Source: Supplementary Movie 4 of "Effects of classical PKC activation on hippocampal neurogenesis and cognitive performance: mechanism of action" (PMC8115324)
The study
The authors give the 12-deoxyphorbol compound ER272 to mice and to cultured cells, and study new neuron formation, memory and how the compound acts, including whether it affects release of growth factors from cells.

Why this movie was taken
It belongs to the live-imaging tests of growth factor release. Serum-starved HEK293T cells express human pro-neuregulin-1 with mCherry in its N-terminal part (outside the cell) and GFP at its C-terminal end (inside). If the outer part is cut off and released, mCherry leaves while GFP stays. Colours show the mCherry/GFP ratio, not raw fluorescence; the scale runs from red to blue, apparently high to low (no colour bar in the frames). Treatment is probably ER272 (5 µM), with Movie 3 as the vehicle control; this is inferred from the order of the TGFα movies, since the caption gives only the number. Single panel, 177 frames. The related figure covers 180 min; frame interval, time of addition and scale are not given for the movie.

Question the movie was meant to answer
Does the mCherry/GFP ratio of the neuregulin construct change over time in these cells, and if so, when, where and by how much?

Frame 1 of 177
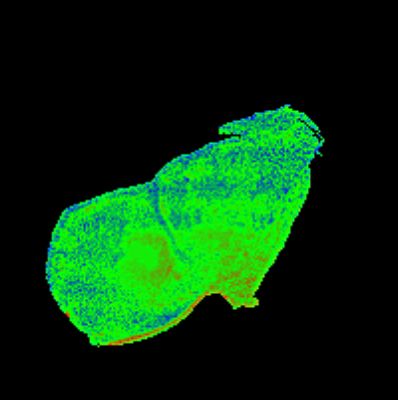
Two touching HEK293T cells, one rounded and one elongated, hold a neuregulin-1 precursor that appears largely uncut, although a single frame cannot prove it. Pro-neuregulin-1 is a transmembrane protein made in the ER, processed through the Golgi and delivered to the plasma membrane. In other work, metalloproteases such as ADAM17 cut it just outside the membrane, freeing the growth factor domain to activate ErbB receptors, and protein kinase C promotes this cut (PMC4929465). ER272, a 12-deoxyphorbol, would be expected to act through that kinase; serum starvation keeps background stimulation low. Shedding should carry mCherry away and leave GFP behind, lowering the ratio.

At the start, both cells have mostly intermediate ratios. Higher values curve around a smooth, round patch in the rounded cell and fill the end of the elongated cell beside the notch between them. These may be precursor pools in ER and Golgi, where cleavage has not yet occurred. The round patch is uniform and free of noise, so both channels are probably saturated there and its ratio is not informative. The thinner outer regions and the cell contact read lower. The rounded cell's rim is high on one side and low on the opposite side, so slight channel misalignment is likelier there than local cleavage. This frame is the baseline for later change.

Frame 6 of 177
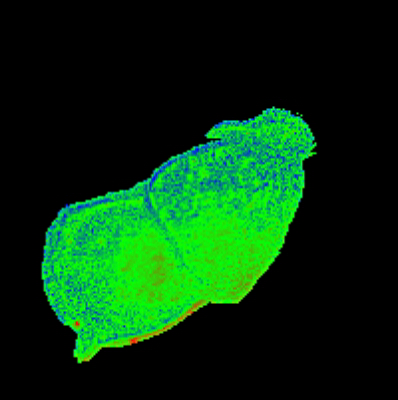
The two cells keep most of their neuregulin precursor apparently uncut: both bodies stay at intermediate ratios, with no cell-wide fall that would signal strong shedding. The elongated cell's high-ratio pool beside the notch weakens gradually and unevenly, and the rounded cell's smooth central patch loses its outline. Precursor leaving the secretory pathway or some cleavage could explain the first change, but a slight change in focus or cell thickness would explain both.

The rounded cell gains a pointed projection at its free corner, where isolated fragments appear first and later join the body. This is probably a thin actin-supported extension hovering around the intensity threshold. Its straight outline, and the suddenly straight border of the elongated cell at the notch, look like cuts in the analysis mask, so they need not be edge remodelling. A high-ratio spot persists nearby, probably an acidic vesicle. GFP faces the cytosol at first and would be dimmed only after sorting into internal vesicles; in HEK293T cells with a related reporter, mCherry-only dots depended on acidification and appeared to be late endosomes with quenched GFP (PMC4929465).

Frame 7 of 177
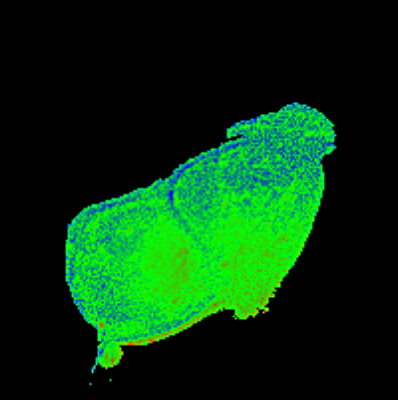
Both cells still seem to hold mostly uncut neuregulin precursor: the ratio pattern is nearly unchanged, with intermediate to high values in the central and notch-side regions and lower values toward the outer ends. Strong mCherry loss is therefore not evident over this interval. The whole pair shifts sideways together in one frame by roughly a twelfth of its length, carrying its contact and the high-ratio spot with it and keeping its shape, so the stage or field moved; coordinated crawling would not fit this.

The rounded cell's corner projection now appears as a round knob on a narrow neck, with a thin thread beyond it. This could be a membrane bleb or the swollen end of a retracting extension, and its near-intermediate ratio suggests it keeps both tags. It is probably not new, because the straight outline in the previous frame would have hidden its shape. The elongated cell's notch-side border is ragged again, as it was before that frame.

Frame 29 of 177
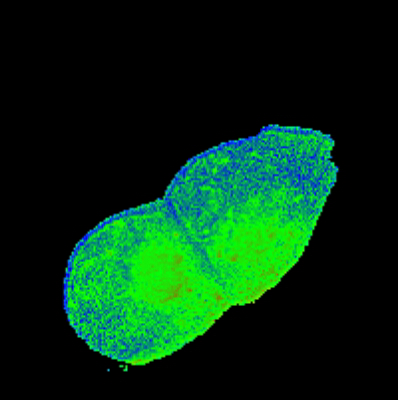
The elongated cell's far half drifts toward lower mCherry/GFP while both cells round off their ragged edges. Part of the fall is optical: at frame 11 the texture sharpens in a single frame, and the outer regions of both cells read lower at once. From then on the rounded cell's periphery changes little, but the elongated cell's far half keeps declining by a few per cent of the colour scale, as early surface shedding would predict. The central pools stay intermediate to high, and the smooth patch in the rounded cell's pool is large and noise-free just after refocusing, so it is probably saturated.

The rounded cell's knob disappears in that same refocusing step, leaving a stub and then fragments that come and go, so its loss may not be a true retraction. The elongated cell's flap and its spur beside the notch shorten gradually over the following frames while total cell area hardly changes, and the pair becomes smoother. Actomyosin tension probably drives this. Phorbol-type PKC activation can remodel actin, but the time of addition is unknown.

High-ratio spots in the notch-side pool stand out once focus improves and last ten frames or more before thinning out, consistent with vesicles. The low outer rims strengthen as the opposite high rim fades, so alignment or focus remains a concern there.

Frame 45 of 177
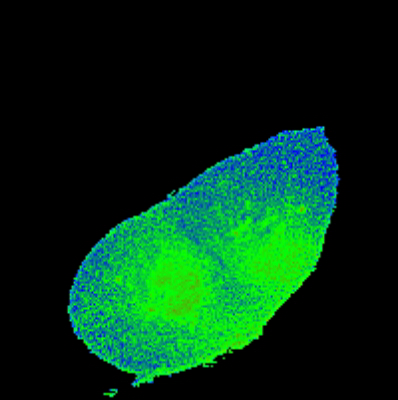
The elongated cell's far end drifts slightly lower in mCherry/GFP as it begins to swing around its partner. Its central pool loses most of its highest values, and the rounded cell's pool also dims, though it remains higher. Gradual surface shedding with an internal precursor reserve would fit the far-end change, which appears while the picture is still fairly sharp. The weakening of both pools is harder to interpret, because fine texture fades toward the end of the interval.

The notch fills first and then bulges outward, while the opposite groove flattens more slowly, leaving one smooth oval outline. Cells spreading against each other could do this, but the apparent area grows as texture is lost, so defocus blur probably contributes to much of the later change. The low-ratio contact line blurs but persists, so there is no sign of fusion. The rounded cell also shows a thin process from its free corner, later reduced to a stub and a detached-looking fragment, perhaps still joined by a thread too dim to show. Its low outer rim fades without matching interior recovery, supporting an alignment or focus effect there.

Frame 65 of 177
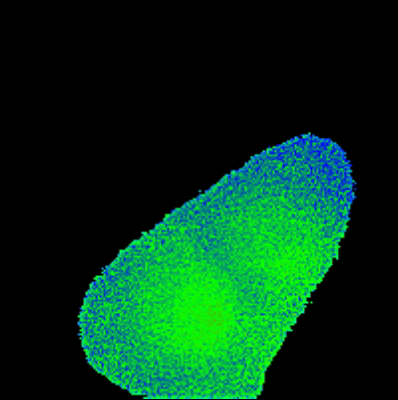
Neither cell shows an interpretable new loss of mCherry here, because the pair is progressively going out of focus. Fine texture fades throughout, the contact line softens, the elongated cell's high-ratio spots vanish and the apparent outline swells. The highest mCherry/GFP values fade from both central pools and from the notch-side margin, while the outer regions stay level. Slow draining of a precursor reserve could lower the pools, but blur mixes high and low regions and would do the same, so neither draining, vesicle clearance nor loss of the boundary can be inferred. There is at least no abrupt release.

The margin of the rounded cell toward its free corner fills out as a broad front, soon passes beyond the recorded field and overtakes the thin process, so its flat lower border is not a real cell edge. An actin-driven lamella could look like this, but out-of-focus light spreading past the intensity threshold is at least as likely. The nearly straight shared flanks and the rounding of the elongated cell's pointed tip carry the same doubt.

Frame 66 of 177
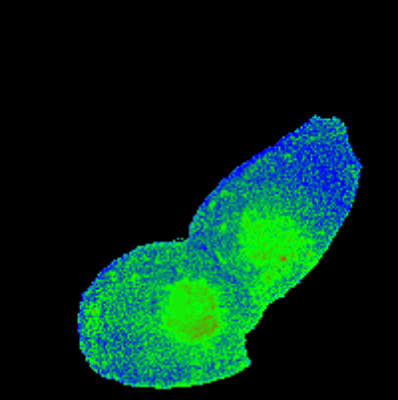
Both cells still hold high-ratio internal neuregulin pools, so the precursor reserve had not drained. In a single frame the notch, the contact line, both compact central pools and the elongated cell's small high-ratio spots all return, and the pair's apparent area shrinks by about an eighth. Cells could not rebuild all this in one step, so the focus was restored, and the swollen oval outline and broad front were largely defocus blur. The sharp view also shows that the elongated cell has swung toward an end-to-end position, which must have happened gradually under the blur.

With structure resolved, mCherry/GFP is lowest in the elongated cell's far half and along outer margins, and highest in the central pools, especially the notch-facing side of the rounded cell's. This fits shedding at the surface while precursor in ER and Golgi stays uncut. The far half is clearly lower than when the cells were last sharp, so a decline during the blurred period is plausible, but this one-frame jump is not a release event. The spots may be late endosomes or lysosomes in which mCherry outlasts GFP.

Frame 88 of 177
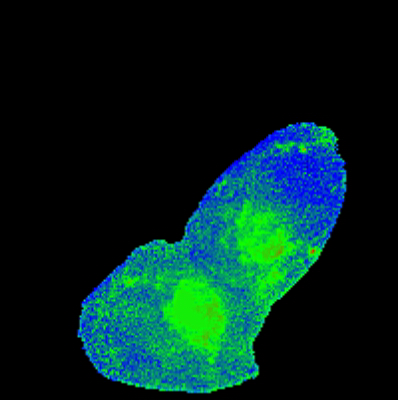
The elongated cell holds a low mCherry/GFP ratio in its far half without falling clearly further. The zone deepens only as focus finishes settling in the first frame or two, then reads the same when the picture is next sharp at the end. Its precursor pool persists and looks lobed, suggesting Golgi. Surface cutting may therefore be roughly balanced by arriving uncut protein for now. The rounded cell's outer cytoplasm ends slightly lower and its pool loses some of its highest values, although part of that pool is a flat, probably saturated patch that cannot report a change.

High-ratio spots turn up at the far tip, along the flank and beside the pool at different times, probably mobile vesicles retaining mCherry, though individual ones cannot be followed. A new band of them beyond the low zone raises another possibility: that zone may include the nucleus, where a GFP-tagged intracellular fragment could collect.

The notch and groove flatten, then return with sharp texture in a single frame, so this was probably defocus again. The far tip loses its angular corners and stays blunter.

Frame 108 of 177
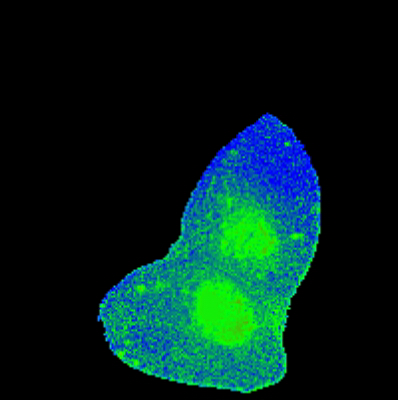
The elongated cell keeps a strongly polarised neuregulin pattern: low mCherry/GFP now extends to its far tip, while its central precursor pool persists. The rounded cell's pool persists too, but much of it is a flat, probably saturated patch whose ratio cannot change visibly. This fits continued surface shedding with an uncut reserve in ER and Golgi, but the far half as a whole falls only slightly, and the low zone spreads mainly as the tip's spot-bearing cap is lost. That cap first throws out a brief point, then rounds off and later tapers again, so retraction or vesicle movement could account for the change without new cleavage. The loss of the spot band also weakens, without excluding, my suggestion that the zone includes the nucleus.

The elongated cell swings relative to its partner, opening the notch and drawing the two pools closer, probably through actomyosin tension and shifting adhesions. High-ratio spots come and go along its flanks and persist near the rounded cell's outer margin, where one peaks transiently, consistent with mobile endosomes or lysosomes. The rounded cell shows no clear overall decline in this interval, so the response remains uneven between the cells.

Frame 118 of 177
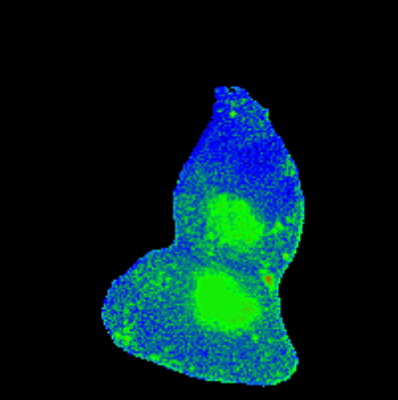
The elongated cell now shows its internal organisation more clearly. Its lowest mCherry/GFP values form a rounded zone against the central pool, with high-ratio spots along the flank and in the tip beyond. This revives the possibility that the zone includes the nucleus, with the pool as juxtanuclear Golgi. In other work, a neuregulin intracellular fragment freed after shedding can enter the nucleus (PMC4929465); here it would carry GFP without mCherry. Surface loss over a thin region could look similar, and without a nuclear marker this remains a guess.

The pattern softens at first, then sharpens abruptly at frame 114 together with both cells' outlines. The far half and the rounded cell's cytoplasm both read lower in that step, so refocusing explains much of the apparent deepening, though later frames at steady focus keep the lower values. The rounded cell's pool stays high, but its flat core is probably saturated. None of this is a release event.

Much of the elongated cell's narrow, ragged tip also appears in the refocusing step, so a thin end already present was probably too blurred to show; it lengthens only a little afterwards, probably by protrusion. The cell continues to line up end to end with its partner as notch and groove deepen. Very high-ratio spots appear briefly on its flank and later near the contact, consistent with mobile degradative vesicles.

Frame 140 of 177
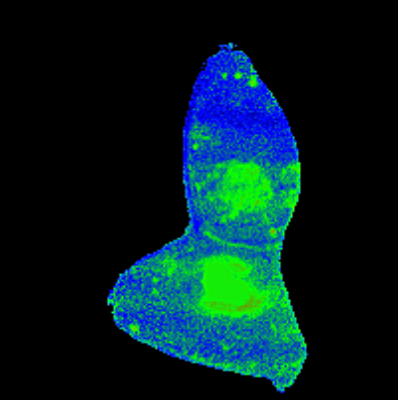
The two cells stay joined while pulling into a more stretched pair: from about frame 126 the elongated cell advances its tip and carries its central pool away from its partner, whose own pool stays almost still. The distance between pools grows by about a quarter and the waist between the cells narrows by a similar fraction, while the rounded cell's flanks become concave toward a pointed corner. Protrusion against actomyosin tension probably drives this.

Their contact, which earlier read low, now holds a thin line of higher mCherry/GFP, first partial, then curved across most of the junction. Uncut neuregulin may persist or accumulate where the membranes meet, perhaps less accessible to protease, but focus or channel offset could also create such a line.

The elongated cell's pool broadens and becomes ragged without visibly draining. The rounded cell's pool becomes indented with higher values along its outer edge, but its core is flat and probably saturated, so whether it drains cannot be judged. The low zone changes from rounded to a transverse band, weakening my nuclear interpretation. It deepens only slightly and then levels off, so no new shedding burst is evident. Spots in the tip and flank keep appearing and fading, as mobile vesicles would.

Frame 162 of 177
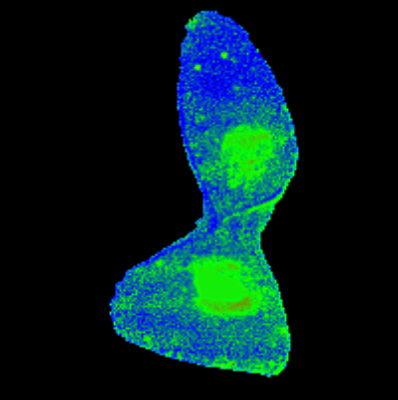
The elongated cell pulls away from its partner without a new fall in mCherry/GFP, so this interval shows movement more than neuregulin shedding. Its tip, low zone and central pool advance together, as in whole-body translocation, probably driven by protrusion and actomyosin pulling against the junction. The shared movement does not tell us whether the low zone is nucleus or thin, shed surface. The zone does not deepen and looks patchier at the end, while both precursor pools persist and the elongated cell's becomes more compact.

The cells remain attached: their contact straightens, then tilts, and the rounded cell is drawn into a narrower neck beneath it. Its pointed free corner rounds off earlier, probably by retraction. A low line now runs beside the high contact line, so channel offset looks likelier than the neuregulin accumulation I suggested. High-ratio spots in the tip change number and position throughout, consistent with mobile endosomes or lysosomes.

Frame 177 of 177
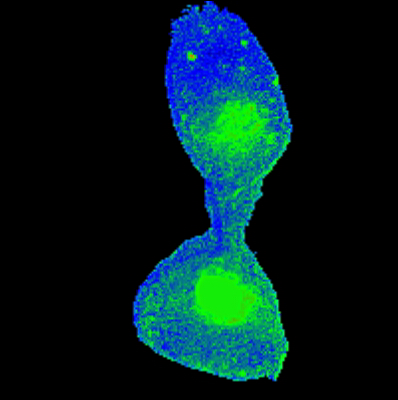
The two cells are being pulled towards separation but stay joined, and neuregulin shows no new cell-wide mCherry loss. The elongated cell's body keeps advancing, its tip reaching the edge of the recorded field, while the bridge lengthens and narrows to about half its width. The contact line shrinks to a short oblique streak, as expected if junctional area is being lost or turned edge-on. Streaks briefly run along the bridge, probably stretched membrane folds or overlapping processes under tension; their paired low and high values could again be channel offset. The rounded cell draws in its side corner, probably by actomyosin contraction and adhesion release.

The elongated cell's low-ratio far half persists without deepening, while its pool becomes more diffuse, through precursor export or focus change. Spots still change in its tip. The rounded cell's pool keeps its flat, noise-free core, so its persistence says little about an uncut reserve there. Overall, the two cells show a gradual, uneven decline that has levelled off, largest in the elongated cell's far half, rather than abrupt shedding; one movie cannot assign it to the drug.

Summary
Pro-neuregulin-1 is made in the ER, passes through the Golgi and reaches the plasma membrane, where in other work metalloproteases, promoted by PKC, release its outer part (PMC4929465). Here release should lower mCherry/GFP. Two joined HEK293T cells begin with mostly intermediate ratios (frame 1). The elongated cell's far half drifts lower by frame 29, is clearly low when focus returns at frame 66, holds level to frame 88, steps lower around frames 114–116 and then stays level to 177. The rounded cell's peripheral cytoplasm declines about half as much. Central pools stay higher in both cells, probably ER–Golgi precursor, but they also lose their highest values, and the core of the rounded cell's pool is saturated, so it cannot report change. Meanwhile the elongated cell swings from beside its partner to end-to-end (by about frame 120), and from about frame 126 it moves off, roughly doubling the distance between the pools and stretching the junction into a narrow bridge. A closely related neuregulin assay imaged once per minute for 180 minutes (PMC7176668), so about one minute per frame is likely but unconfirmed.

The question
Yes, the ratio falls, but the cause is not settled. Comparing only sharp frames, and if the colour scale is linear, the elongated cell's far half loses a little over a fifth of the blue-to-red range between frames 11 and 116, and the rounded cell's periphery about an eighth; both then level off. Several apparent steps (frames 11, 66, 88 and 114) coincide with refocusing, so the fall is best read as gradual. This fits surface neuregulin being cut faster than it is replaced, without an abrupt release. True ratio values need the missing colour bar. In Movie 3, the presumed vehicle control, the field average falls by about a twentieth of the range, less than half the fall here; most of its cells change little, but at least one cell at the field edge falls nearly as far as this far half. Cells with stable ratios there argue against uniform mCherry bleaching as the main cause. One pair of cells, with treatment and addition time inferred, therefore suggests an ER272 effect but cannot establish it. Thickness, channel offset and saturation remain concerns.

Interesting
1. The elongated cell has a rounded low-ratio zone beside its pool (frame 118). A GFP-tagged intracellular fragment may enter the nucleus after shedding. Low confidence, as the zone later becomes a band, and a related reporter in HEK293T cells also lost mCherry fastest in protrusions (PMC4929465), which this thin far half may resemble. Test with a nuclear dye, a γ-secretase inhibitor, and separate GFP and mCherry images.

2. High-ratio spots change in the tip and flanks (frames 66, 118, 177). With a related reporter in HEK293T cells, mCherry-only dots disappeared with bafilomycin and vacuoles carrying both tags, marked by Rab7, appeared, so they are most likely acidic late endosomes with quenched GFP (PMC4929465); recaptured shed ectodomain is an alternative. Fairly confident. Test with bafilomycin, LysoTracker, Rab markers, faster imaging, and blocking metalloproteases.

3. The elongated cell pivots and then moves away, stretching the junction (mainly frames 126–177), while the ratio is already level. PKC activation or released neuregulin may promote motility, but spontaneous migration or late separation of daughter cells is also possible; a presumed vehicle pair in Movie 1 also rotates, without separating. The movement is certain, its cause is not. Test many pairs with vehicle, PKC inhibitor or ErbB inhibitor, and use actin and tubulin markers to look for a midbody.

